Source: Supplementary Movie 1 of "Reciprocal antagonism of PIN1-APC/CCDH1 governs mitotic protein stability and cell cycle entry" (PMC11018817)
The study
The authors ask how the prolyl isomerase PIN1 and the ubiquitin ligase APC/C-CDH1 relate to each other in the cell cycle, and what PIN1 and CDK4 inhibitors do to breast cancer cells.

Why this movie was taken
It is the vehicle (DMSO) control for companion movies of cells given Palbociclib, Sulfopin or AApin (ATRA plus ATO). The cells are human MCF-7 breast cancer cells stably expressing histone H2B-Turquoise, a constant nuclear marker used for tracking, and mCherry-Geminin(1-110), the APC/C-degron reporter, which is degraded when APC/C-CDH1 is active and accumulates when it is not. The colours are not stated; green is probably H2B and red/orange the reporter, with yellow where both overlap. Single widefield view, 10X objective, one image every 30 min, about 4 days (195 frames). No clock or scale bar is visible.

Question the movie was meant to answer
Without drug, how do the reporter signal, division and survival of individual cells behave over several days?

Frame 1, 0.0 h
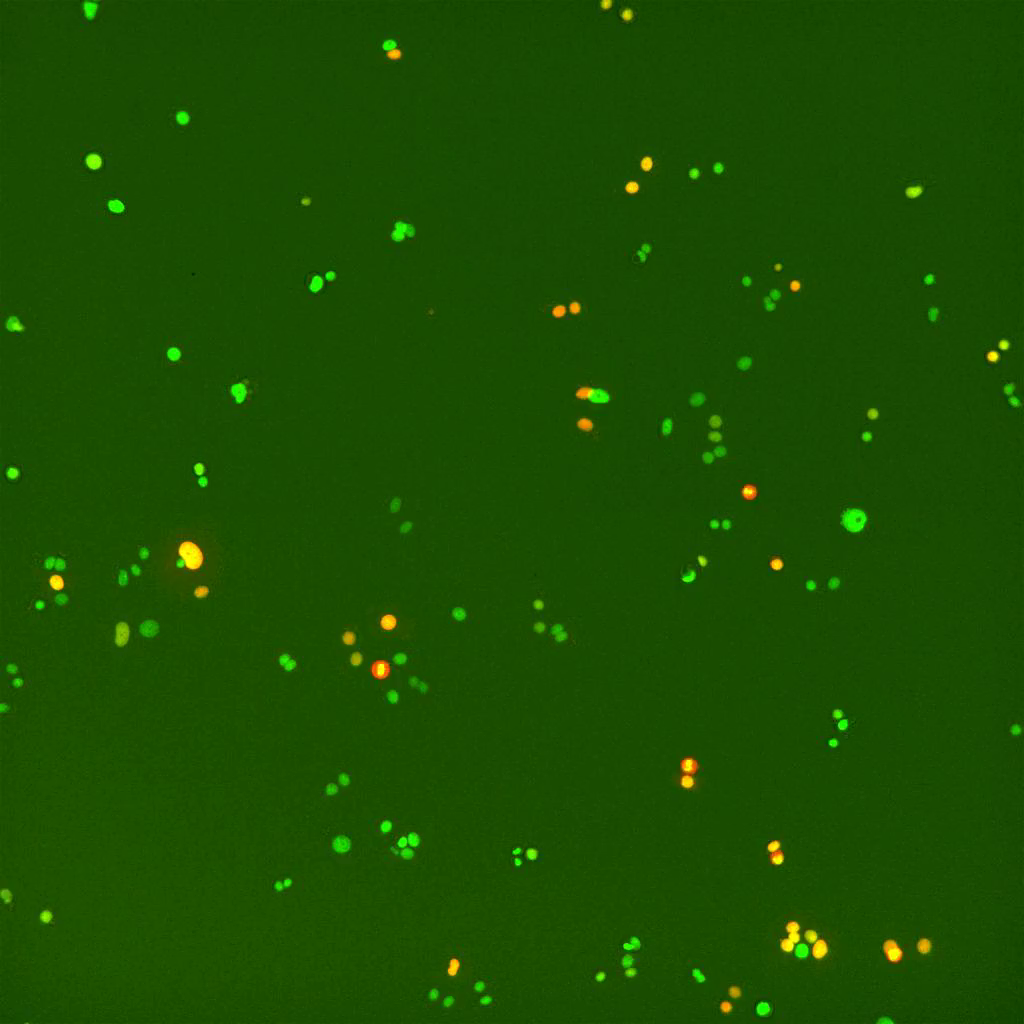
These MCF-7 cells carry two nuclear reporters that together read out the cell cycle. H2B-Turquoise marks chromatin throughout the cycle, while mCherry-Geminin(1-110) carries a degron recognised by APC/C-CDH1. From other work, CDH1-bound APC/C keeps the reporter low in G1 or quiescence. CDK4/6 and CDK2 activity, together with EMI1, then shuts the ligase off near S-phase entry, so the reporter builds up through S and G2 until APC/C destroys it as mitosis ends. PIN1 and CDK4 inhibitors are meant to shift this balance; here, with DMSO alone, the movie sets the baseline.

The population is sparse and unsynchronised. Most nuclei show H2B with little reporter, consistent with active APC/C-CDH1 in G1 or quiescence, and a sizeable minority have accumulated it, so their APC/C-CDH1 is off. A few cells are in mitosis: H2B forms a compact bar, a metaphase plate seen edge-on, while the reporter fills the rounded cell because the nuclear envelope has broken down. Many nuclei sit in pairs with similar reporter levels, probably recent sisters still roughly in step. One very large, reporter-rich nucleus may be polyploid, and a few compact or lobed, H2B-intense bodies may be dying cells; later frames must test both.

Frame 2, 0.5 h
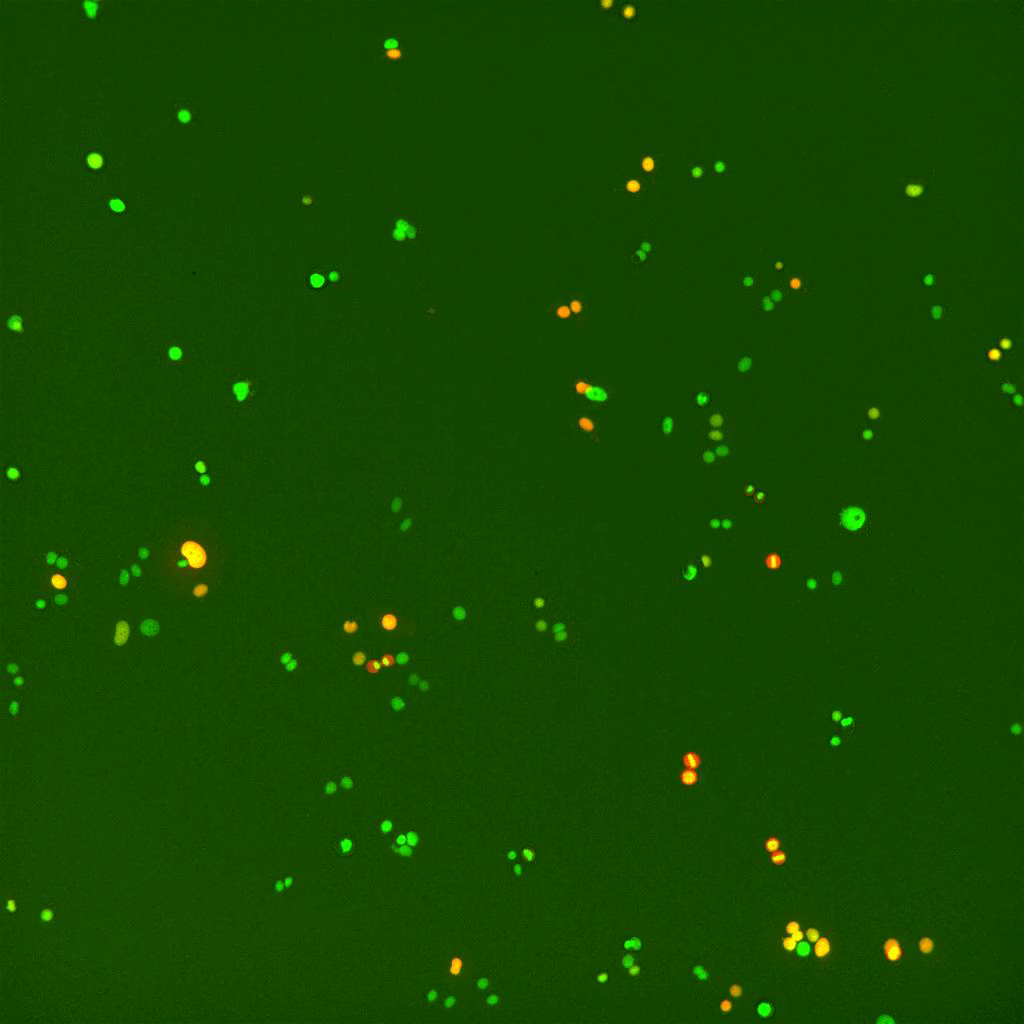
The most advanced mitotic cells have passed the spindle checkpoint and divided, while others are only now entering mitosis. Two cells that held metaphase plates have each separated their chromatin into two compact daughter masses. One daughter pair still has clear reporter throughout its cytoplasm, while the other has only a faint trace, so the second pair is probably further past anaphase onset. Reporter stays high at metaphase and falls after chromosome separation, as expected if APC/C destroys it late in mitosis. CDC20 and then CDH1 may both contribute, and this reporter cannot separate them.

Another plate remains unsplit but has rotated, while its neighbour has rounded up with reporter throughout the cell, its nuclear envelope now presumably open. A second adjacent pair and an isolated cell have also entered mitosis, so some neighbours, perhaps sisters, are nearly in step.

One large reporter-low nucleus has abruptly become compact and irregular. This could be early death, or chromosome condensation in a cell that makes too little reporter to see; one frame cannot decide. The giant reporter-rich nucleus has not divided.

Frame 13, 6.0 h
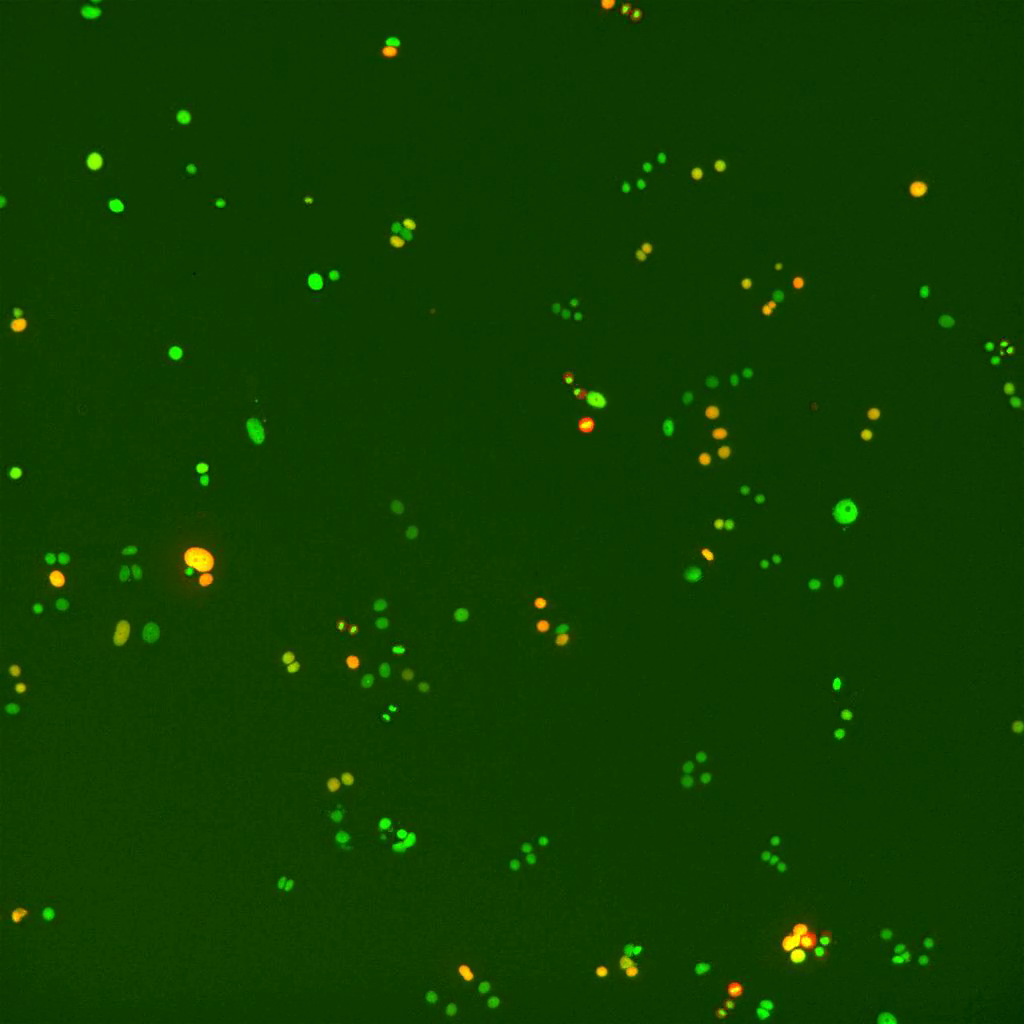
The population is cycling freely through both APC/C switches. Reporter-rich cells keep dividing: one went from a metaphase plate to two reporter-low daughters within 1 h, so APC/C cleared Geminin quickly at mitotic exit. Several neighbouring pairs have each produced four reporter-low nuclei, some members dividing about 1–2 h apart, so probable sisters stay close but not locked together.

Accumulation is slower. Many previously reporter-low or intermediate pairs have brightened gradually over hours, often together, as expected if CDK activity and EMI1 switch APC/C-CDH1 off near S-phase entry.

Mitosis also occurs without visible reporter. One reporter-low cell formed a compact bar, then two compact H2B masses. The large reporter-low nucleus that condensed at 0.5 h scattered into H2B fragments around a core at 1.0 h and by about 3.5 h had become two smooth nuclei with small fragments beside them, probably an abnormal division that left micronuclei rather than a death. Some cells therefore probably express the reporter poorly, and low reporter need not mean G1. Another irregular, compact nucleus has spread into a smooth oval, arguing against death there. The giant nucleus remains reporter-rich and undivided.

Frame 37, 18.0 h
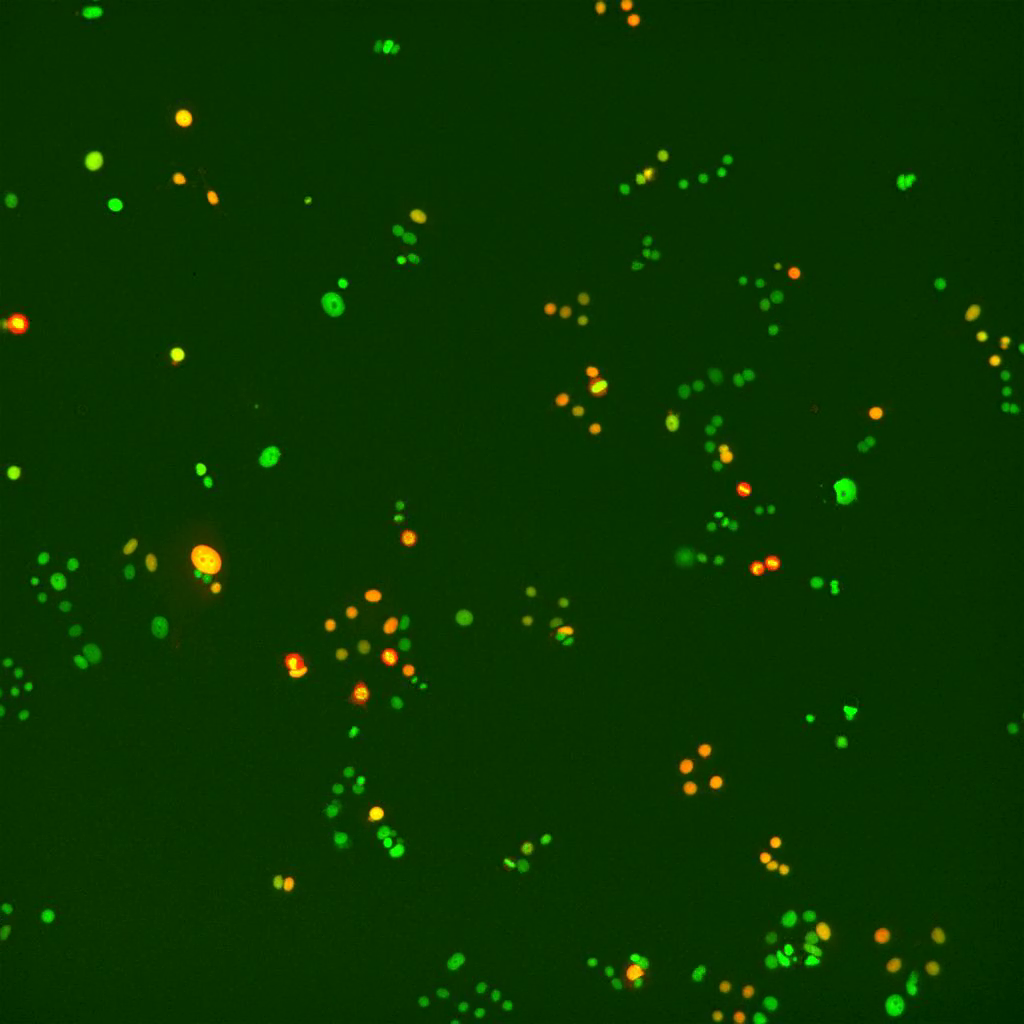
The unsynchronised population keeps growing because APC/C-CDH1 inactivation, division and reactivation repeat at each cell's own pace. Families that were reporter-low have brightened together over 6–10 h, so relatives probably inherit similar CDK activity, inhibitor levels or reporter expression. One pair filled over about 10 h; one sister has divided and the other is still reporter-rich.

The most striking exit was in the lower-right cluster. Three touching reporter-rich nuclei released their reporter into one shared cytoplasm at 13.0 h, formed a single branched chromatin mass at 13.5–14.0 h, and by 15.0 h had become several separate, reporter-low nuclei. This looks like one multinucleate cell making a multipolar division. Another large, elongated cell rounded up near 9 h and left two unequal, reporter-low nuclei by 11 h.

A different route also appeared. One large nucleus faded steadily between about 14.5 and 17.5 h and stayed a single nucleus, so its APC/C probably switched on without mitosis; a bilobed nucleus may have done the same at 11–12.5 h. The giant remains reporter-rich, although its small neighbour divided at 7.0–7.5 h, which favours a cell-intrinsic block or prolonged S/G2. Another reporter-low cell divided near 10 h, strengthening the poor-expression caveat, and several isolated nuclei barely change.

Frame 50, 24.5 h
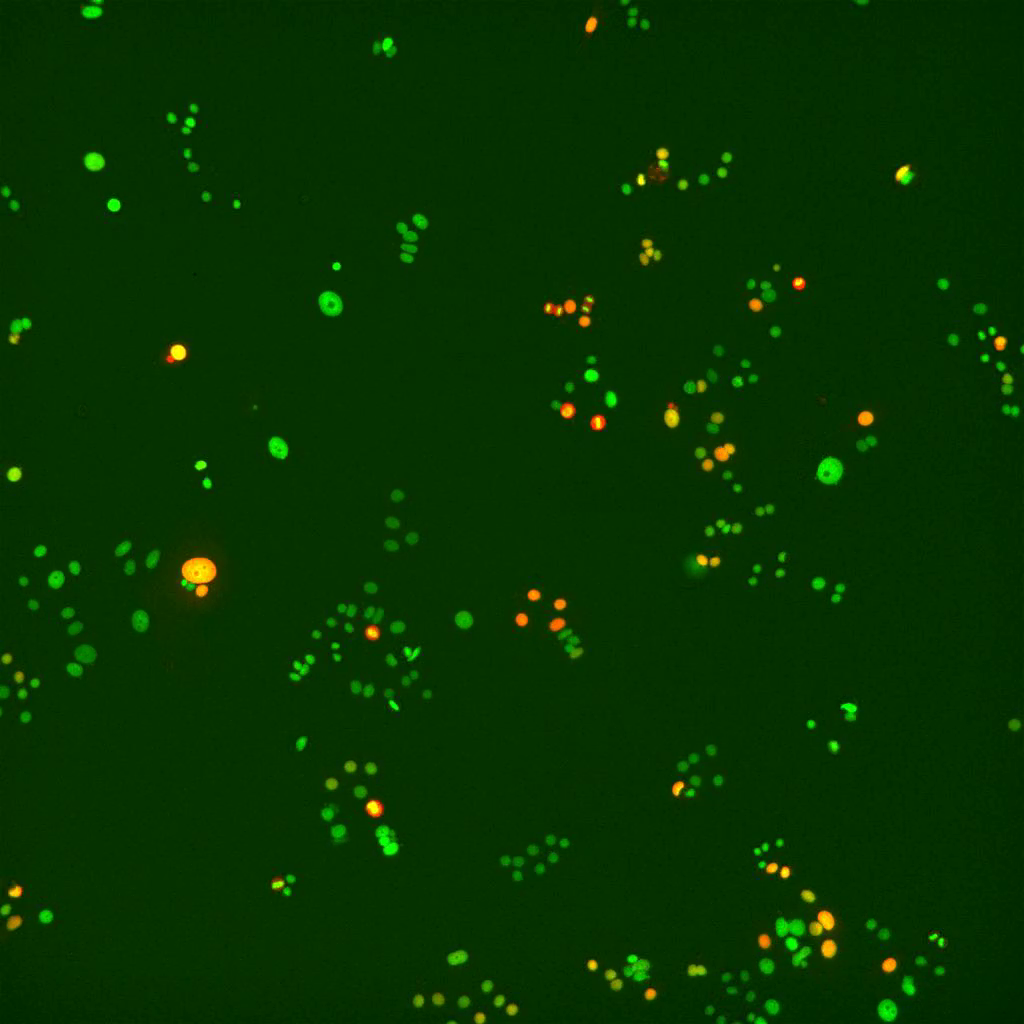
APC/C-CDH1 is being reset across whole families, showing that relatives stay close in cycle timing. The crowded central colony, rich in reporter at 18 h, has divided cell by cell into almost entirely reporter-low nuclei, with one rounded, reporter-rich cell left. In a nearby four-cell family, two cells are in anaphase together while two remain in interphase; reporter still fills the dividing cells, so its loss is not complete when the chromatids part. Another family has mostly divided, with one reporter-rich straggler. Elsewhere, several reporter-low or intermediate families have gained reporter over the same 6.5 h, probably by entering or progressing through S/G2.

One large, reporter-rich cell rounded up by 22.0 h, partitioned its chromatin at 23.0–23.5 h and left four small reporter-low nuclei by 24.0 h, probably a multipolar division. A single nucleus in the upper part of the field instead faded gradually between about 17.5 and 20 h without dividing, as expected if APC/C came on in interphase. A compact, lobed cell has gained reporter, arguing against death. A granular reporter patch among one family may be a dying or out-of-focus mitotic cell. The giant still has not divided, and several reporter-low isolates are unchanged.

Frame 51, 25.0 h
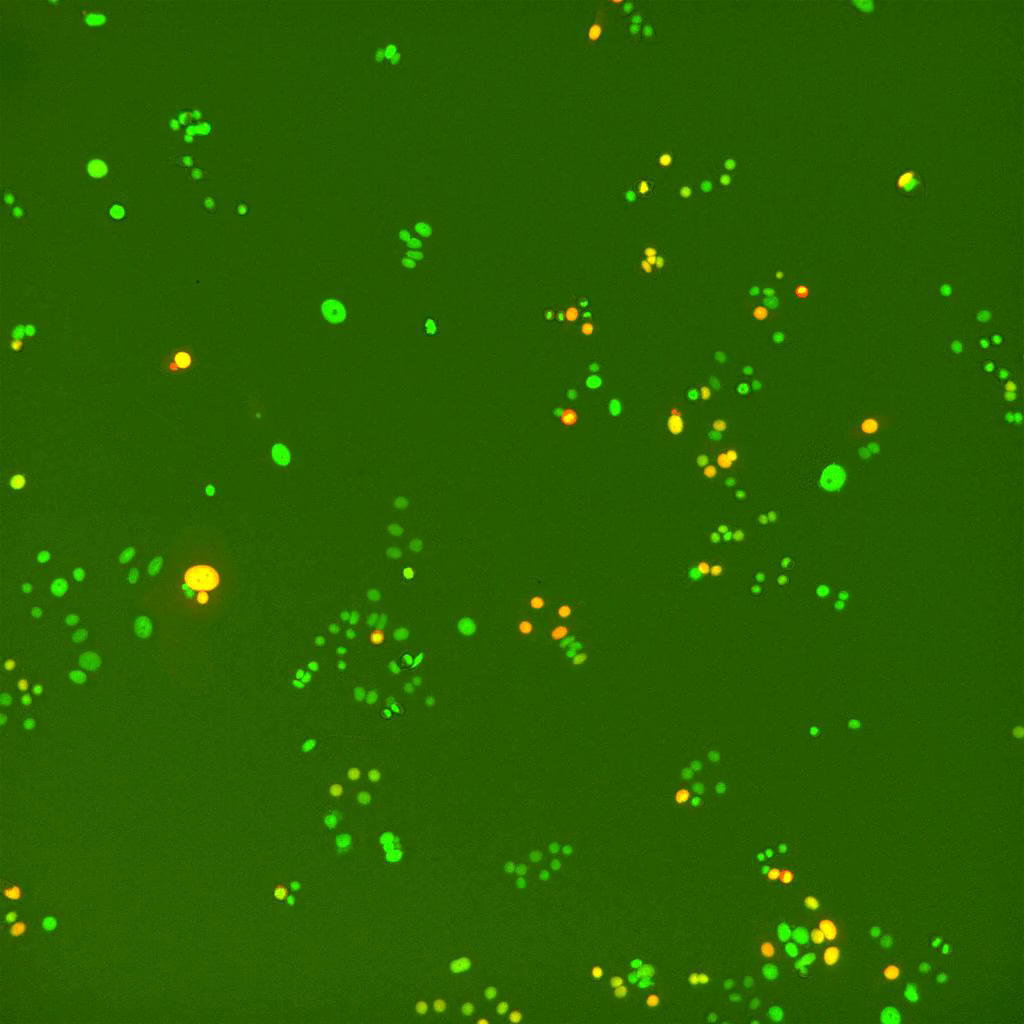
Two divisions in the four-cell family caught in anaphase at 24.5 h are finishing, and APC/C has removed most of their Geminin reporter within about 30 min. The two chromatin pairs are now small daughter nuclei with little reporter, while the two interphase relatives remain reporter-rich. Clearance is therefore specific to cells leaving mitosis and follows chromatid separation. Other rounded cells still hold reporter, including the central colony's straggler, so they have probably not completed exit.

At least two rounded, reporter-rich cells, one with a clear metaphase plate, have disappeared without visible daughters, and several compact H2B bodies have vanished or appeared elsewhere. The whole field also shifted and its background rose, so medium exchange or handling probably dislodged loosely attached mitotic and dying cells; these losses should not be scored as death. The granular patch vanished too, favouring loose material, though a detached mitotic cell remains possible. Brighter H2B across the field is probably not biological. The giant persists unchanged.

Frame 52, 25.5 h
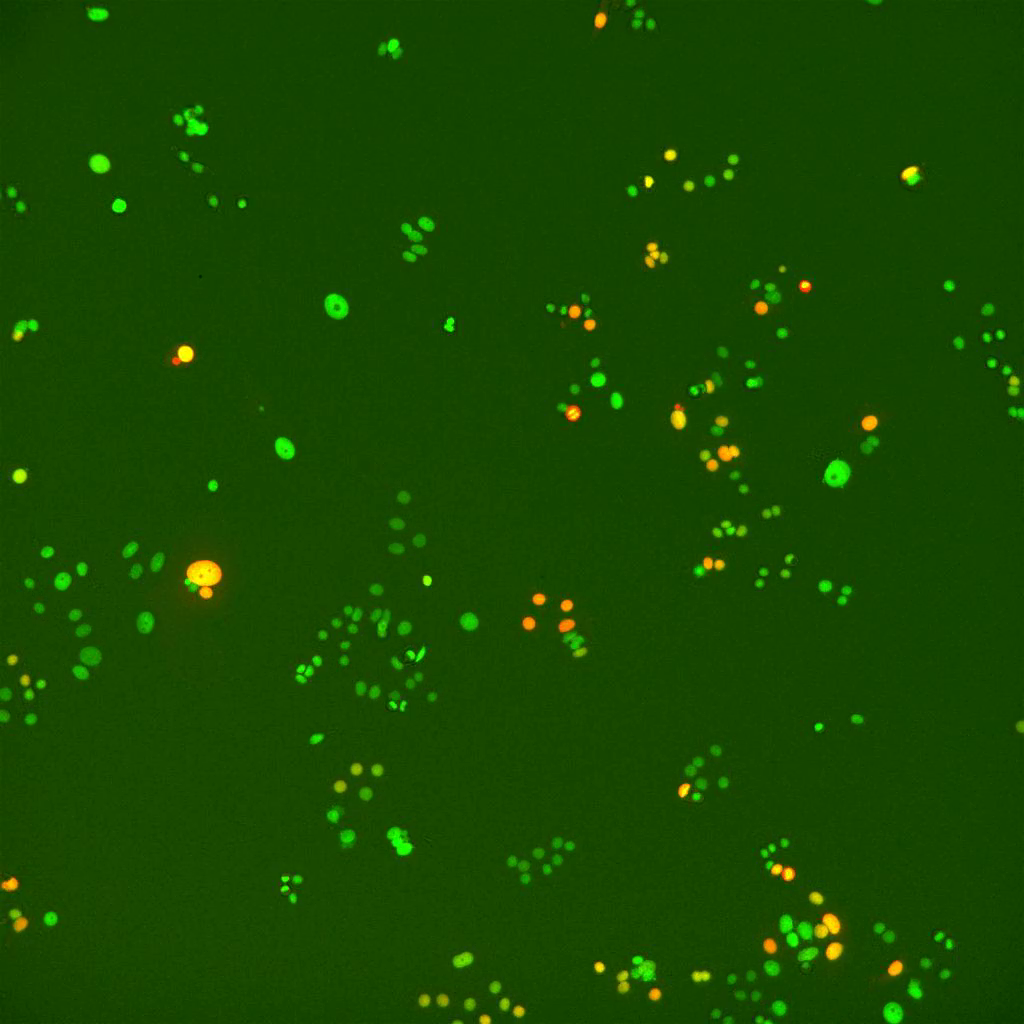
The central colony has now completed its reset: its last rounded, reporter-rich straggler has become a close pair of compact, reporter-low H2B masses, so APC/C cleared Geminin as the cell left mitosis. A second rounded cell, beside two reporter-low neighbours in the lower part of the field, did the same within this 30 min. Two independent cells again show how abrupt the reset is compared with the hours of accumulation. Both survived the disturbance at 25.0 h, so the remaining mitotic cells can still exit normally.

Other cells have not reached that point. One reporter-filled round cell in a small family now shows a clear chromatin bar, probably metaphase or very early anaphase, and another keeps its bar and reporter. The four reporter-rich neighbours near the colony remain in interphase, and the giant is unchanged.

Background has fallen back, supporting a technical cause for the earlier brightening. Two compact H2B bodies moved farther than the attached nuclei, so they are probably loosely attached; their fate is unclear.

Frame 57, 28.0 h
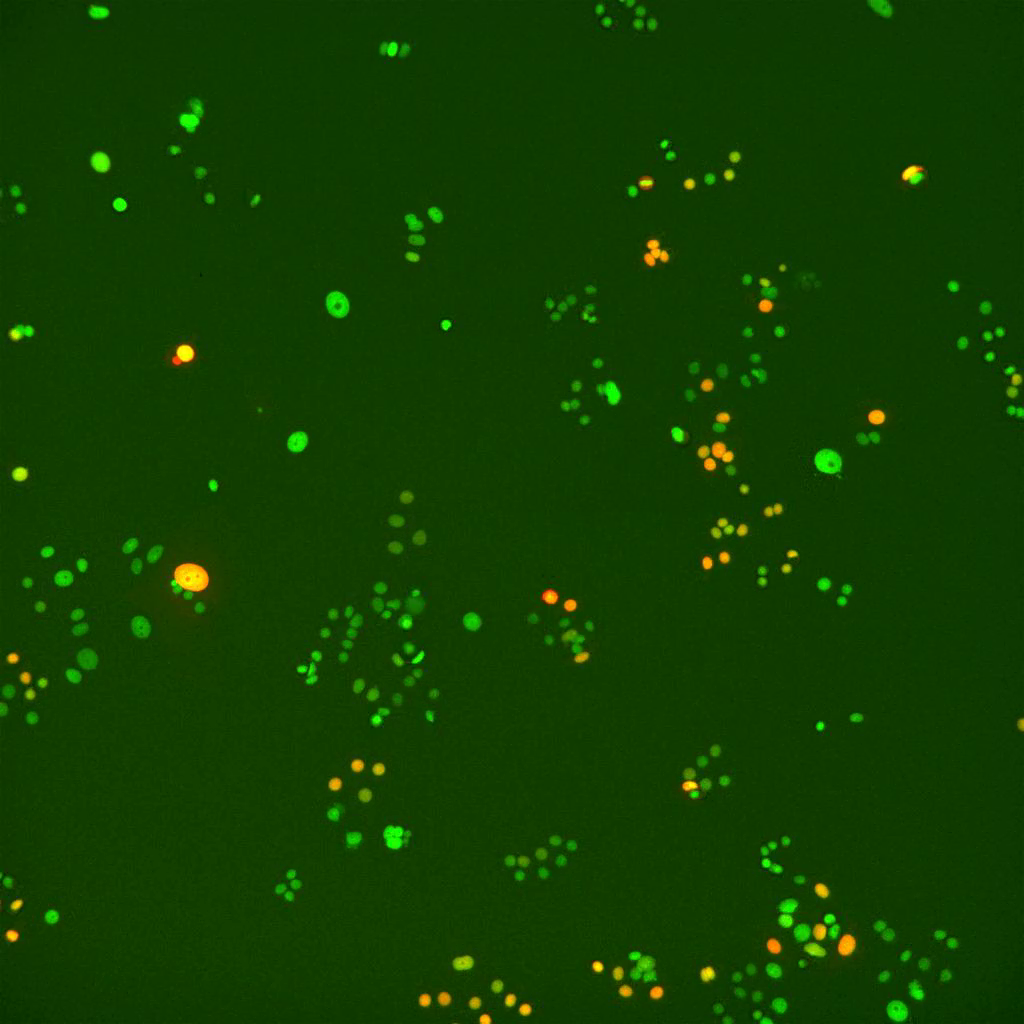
The reporter-rich cells reach mitosis one after another, and the group of four beside the colony shows the sequence. One cell rounded up by 26.0 h, held a metaphase plate at 26.5 h and had separated its chromatin by 27.0 h. A second followed about 30 min later, and by 27.5 h both had left reporter-low daughters. A third has now rounded, while the fourth remains in interphase, so relatives stay close without sharing a trigger.

The giant's reporter-rich neighbour also divided, with its chromatin separating at 26.5 h and reporter-low daughters by 27.0 h. If it descends from the division at 7 h, one cycle takes about 19.5 h. The undivided giant beside it further favours a cell-intrinsic block. Another large cell, in the lower-right cluster, formed a plate and left reporter-low nuclei.

One large cell rounded up and lost reporter, but only one compact H2B mass is visible; overlapping daughters, failed division or death remain possible. Meanwhile, several intermediate families gained reporter gradually, consistent with continued APC/C-CDH1 inactivity through S/G2.

